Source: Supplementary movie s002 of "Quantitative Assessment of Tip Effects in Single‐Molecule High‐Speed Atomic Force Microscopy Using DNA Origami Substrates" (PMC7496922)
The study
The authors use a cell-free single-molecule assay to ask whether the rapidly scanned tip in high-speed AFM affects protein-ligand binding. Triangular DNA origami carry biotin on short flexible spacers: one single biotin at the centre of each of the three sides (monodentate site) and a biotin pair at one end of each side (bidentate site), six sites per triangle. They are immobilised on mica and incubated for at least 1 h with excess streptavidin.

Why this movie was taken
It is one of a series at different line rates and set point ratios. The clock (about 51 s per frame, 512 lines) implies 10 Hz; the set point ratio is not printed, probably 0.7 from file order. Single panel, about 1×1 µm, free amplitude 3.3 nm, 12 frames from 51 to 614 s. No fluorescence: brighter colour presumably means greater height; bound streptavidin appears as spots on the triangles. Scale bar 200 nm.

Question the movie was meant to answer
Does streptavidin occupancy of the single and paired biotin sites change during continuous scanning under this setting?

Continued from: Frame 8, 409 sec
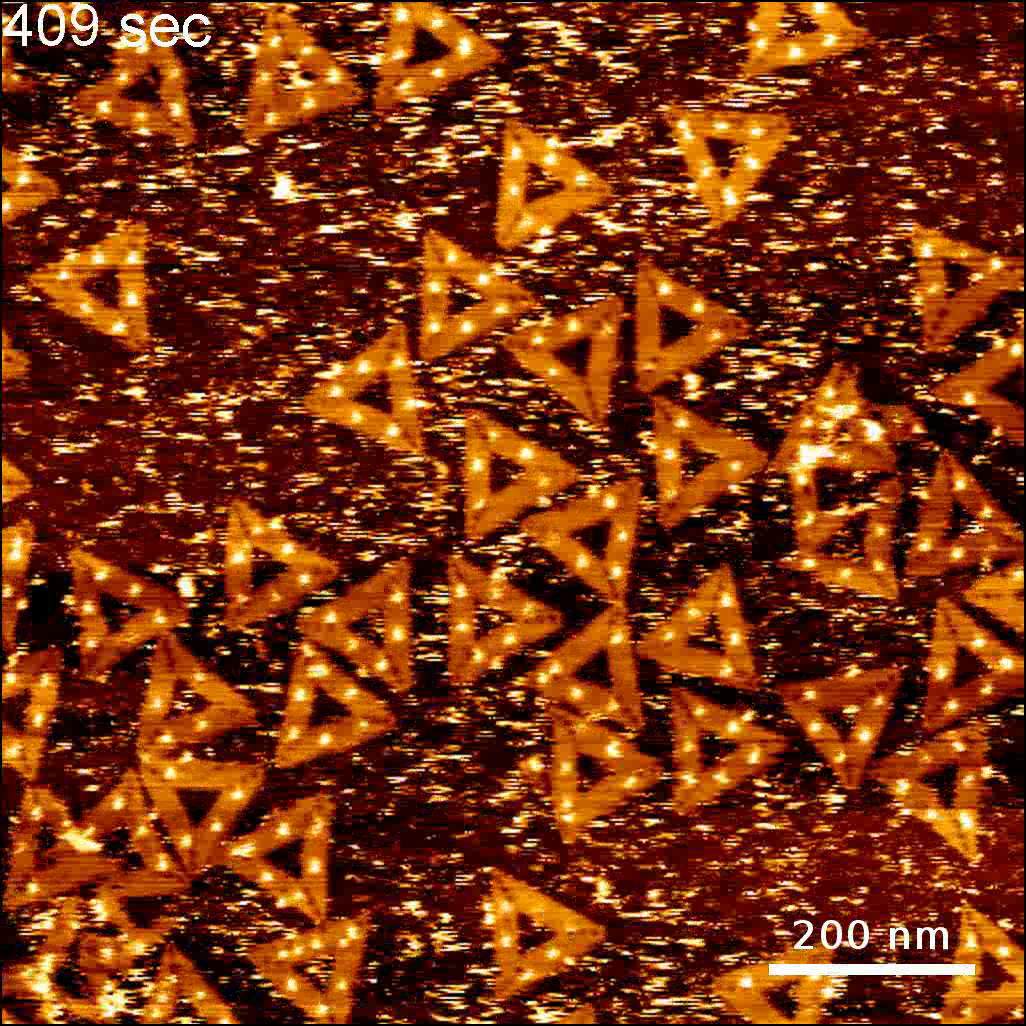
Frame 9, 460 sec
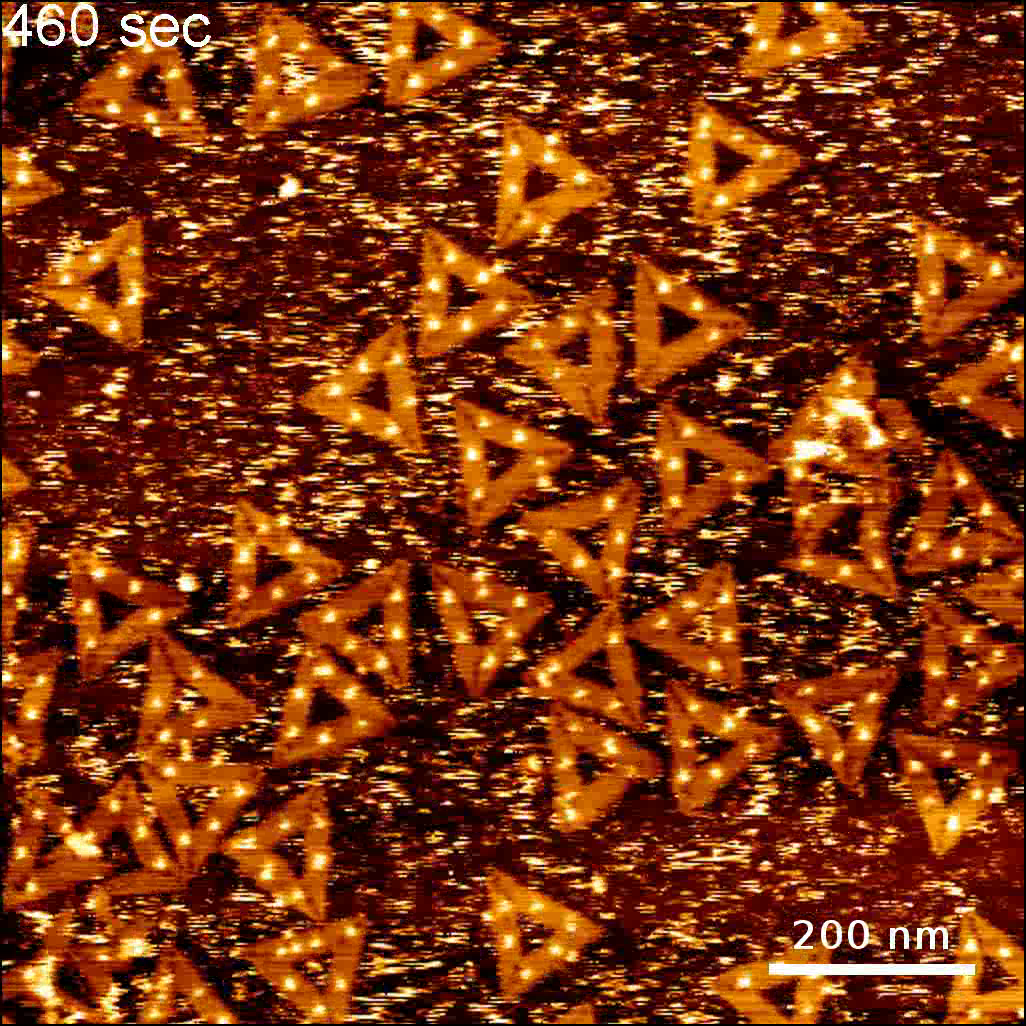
Origami keep breaking and re-forming their mica contacts while the streptavidin-biotin bonds mostly hold. Between passes, the triangle near the upper right turns about 25° from pointing down to pointing sideways, while one near the lower right goes from pointing sideways to pointing down, by about 30°. Both turns are most simply clockwise, and both frames keep all six spots. Their different end positions again argue against one preferred resting angle.

The restless triangle turns roughly 15° further clockwise, and the three spots along its right side turn with it. This strengthens the case that its streptavidin is carried along rather than exchanged, although its opening fills with streaks again. The origami to its left, across a neighbour, pivots by almost 20° the other way and also carries six spots, so the drag does not impose one sense of rotation.

In the central row, one triangle has a distorted upper corner, probably from slipping mid-scan, yet the same three spots remain around its left corner. Tall material has thickened around the upper frame of the overlapping assembly, perhaps aggregated protein or piled-up DNA. Well-anchored neighbours largely keep their spot patterns, so no net loss is apparent.

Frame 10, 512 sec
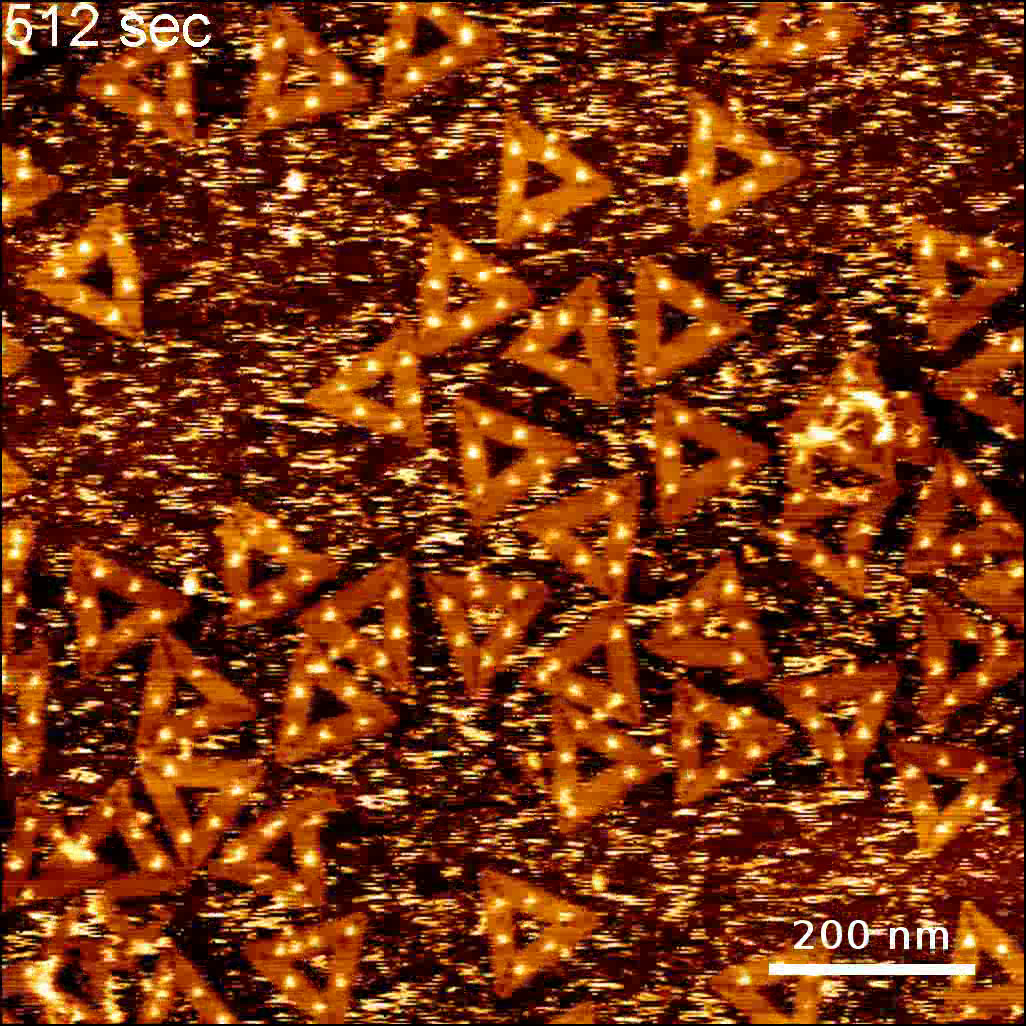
The DNA frames keep slipping on the mica while their streptavidin stays bound. The restless triangle, left-pointing at the last pass, reverses and turns about 20° counterclockwise, and its five clear spots keep their order around the frame. A triangle at the upper left turns about 15° the other way and also keeps its spots. The opposite senses suggest that local contacts, rather than one uniform drag direction, help set each turn.

The central-row triangle with the distorted corner is regular again, still with three spots around its left corner, and has turned almost 20° counterclockwise, so mid-scan slipping explains its shape better than damage. Another triangle, in the lower-left cluster, now has a smeared upper corner, probably for the same reason. Just below the central-row triangle, a right-pointing origami gains a compact spot at a mid-side single-biotin site that had been empty in every earlier pass, giving it six; free streptavidin has probably bound there, so refilling can happen even late in the scan.

In the overlapping assembly, the tall material spreads from patches into a broken arc, and the lower frame now points down. Loose DNA or aggregated protein is probably being pushed around. Elsewhere, well-anchored origami show no clear net loss of streptavidin.

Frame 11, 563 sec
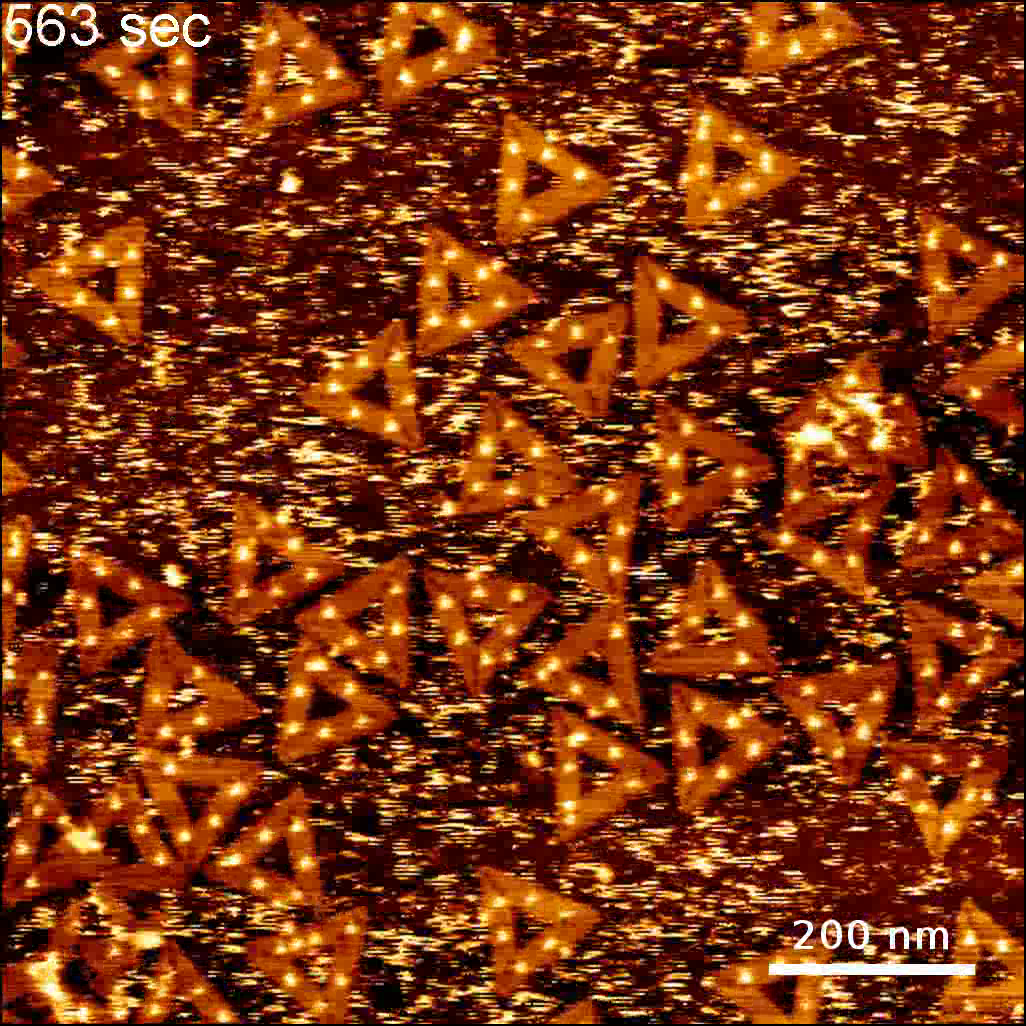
Streptavidin again outlasts the mica's grip on the DNA. In the central row, one triangle turns roughly 25° clockwise as a rigid body, and its six spots turn with it in the same order, including the one gained at the last pass, so both single and paired sites probably stay filled. An extra spot at its lower-left corner is more likely adsorbed protein than a seventh ligand site. The left-pointing origami above it turns by a similar 25° the same way, while the restless triangle continues counterclockwise by about 15°, so anchoring still looks local.

Two better-held neighbours in the central group keep all six spots in nearly unchanged positions, the clearest sign here of stable occupancy, although rapid rebinding between passes would look the same.

The smeared triangle in the lower-left cluster is regular again, supporting mid-scan slipping over damage. In the overlapping assembly, the tall arc has broken into patches, so that material remains loosely held.

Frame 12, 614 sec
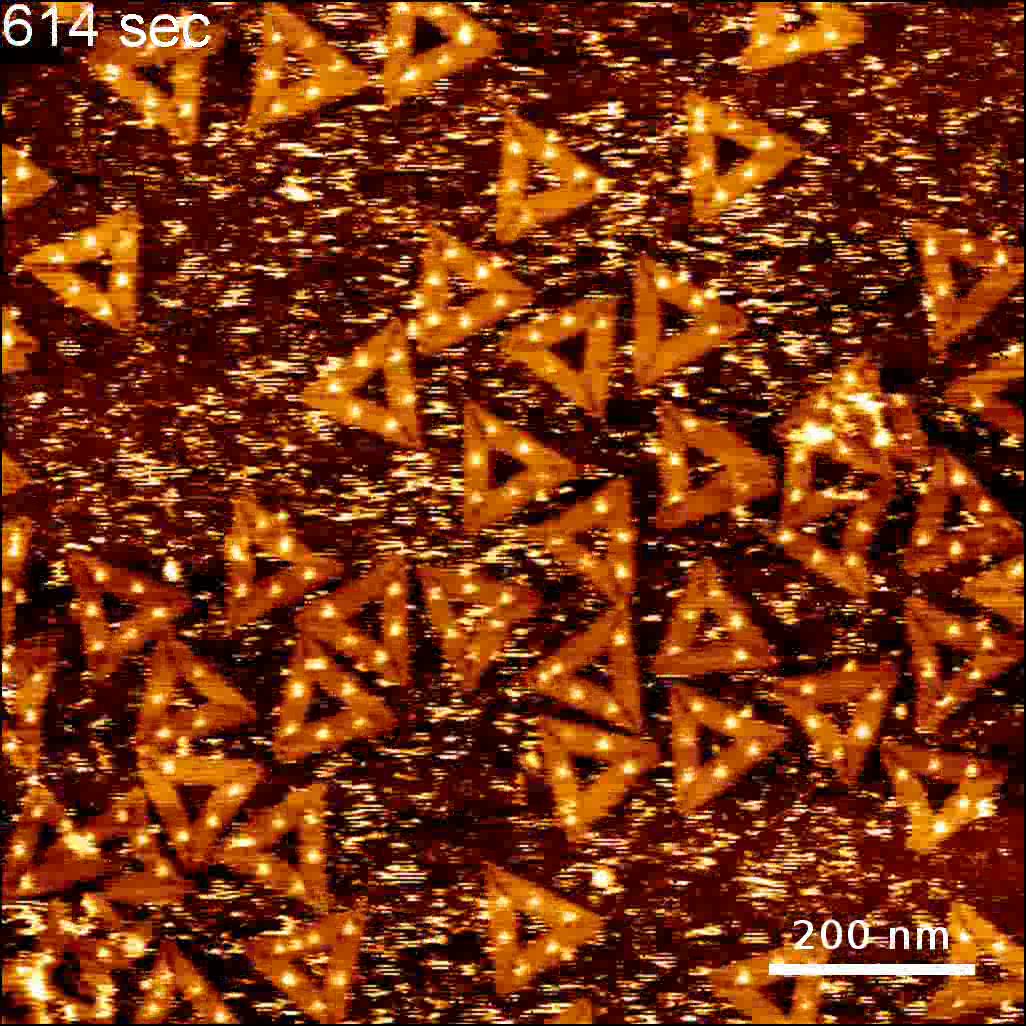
The DNA frames' hold on mica remains weaker than most streptavidin-biotin bonds in this last pass. The central-row triangle that turned clockwise swings back almost 20° and keeps several spots; the extra one at its corner is gone, supporting loosely adsorbed protein rather than a ligand site. Below the central group, a right-pointing triangle turns about 10–15° counterclockwise with four clear spots, while the one at the paired site near its upper-left corner fades. At the lower right, another frame turns about 10° clockwise, so turning still looks local.

One better-held neighbour keeps all six spots in order. The down-pointing triangle beside that group turns about 10° clockwise and loses clear spots near its tip and on its right side while streaks cover its opening, so this could be unbinding or protein swinging on its spacer. The triangle left of the overlapping assembly also loses a spot that had been steady, without turning.

Counted over about 30 triangles, filled single sites go from roughly 78% in the first pass to 81% in this one, and pairs from about 79% to 91%. Individual sites fluctuate, but there is no net decline across the ten minutes. Refilling by excess streptavidin between passes could still hide ruptures.

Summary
Each triangular DNA origami is a rigid pegboard whose spacer-linked biotins hold streptavidin, while weaker contacts, probably cation bridges, hold its DNA to mica. At 51 s about 78% of both single and paired sites already show a streptavidin spot. Pairs rise to about 91% by 153 s and stay near there; singles stay near 80%. Most frames hardly turn between passes (median 2°), but from 102 s a few pivot by 10–30°, in both senses, and carry their spots with them. The triangle below the irregular assembly turns in nearly every pass, yet one single-biotin site stays empty throughout while most others stay filled, which marks its orientation. The triangle beneath it turns four times between 204 and 409 s with all six sites filled. Tip drag is a likely cause of turning, though thermal sliding is not excluded. Distorted triangles become regular again one pass later, often at a new angle, which fits slipping mid-scan better than broken DNA. One irregular assembly, probably overlapping origami, keeps rearranging through 614 s, while most triangles stay intact.

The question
Under this setting, net occupancy does not fall. Single sites go from about 78% to 81% between the first and last pass, and pairs from about 79% to 91%. The early rise in pairs probably reflects binding of excess streptavidin, better-resolved protein, or both. By 614 s pairs are fuller than singles, but neither shows tip-induced net loss. The same kind of count does find loss in two faster-scanned movies of the series (about 30 and 40 lines per second if 512 lines, set points not printed): singles fall from about 76% to 62% and from 85% to 65%, pairs by about 10 percentage points. Those counts use only about 20 triangles per frame. Single spots fade and appear, so binding is not static; in faster imaging of other biotinylated origami, single-biotin streptavidin flickers with dwell times below 100 ms, and scanning lowered single-site occupancy far more than pairs [PMC11475364]. Passes 51 s apart cannot see such exchange, and rebinding could hide ruptures. The count also cannot show loss during the first pass. An unscanned neighbouring area would test that.

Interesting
The site pattern comes in two mirror-image forms, about 22 and 12 of the 34 triangles measured, with streptavidin visible in both. Origami probably land on either face, and in one group the biotins may start on the mica side. The two patterns are clear; how protein shows through is a guess. Comparing occupancy and turning between faces, with more triangles, would test it.

About 85% of triangles lie within 15° of having one side perpendicular to the scan lines, against 50% expected at random. The bias is already present at 51 s and barely changes by 614 s, so continued scanning does not build it up. Deposition, mica's lattice or the first pass could. Rotating the scan direction and mica independently would separate these.

Streaks on bare mica become about 1.5 times denser by 512 s, then fall partly back by 614 s, whereas they halve in the two faster movies. Scanning may mobilise adsorbed streptavidin here, but the DNA dims as streaks rise, so height scaling or a tip change could contribute. Streaks in a triangle's opening did not predict its next turn. Rinsing away free protein would test their origin.

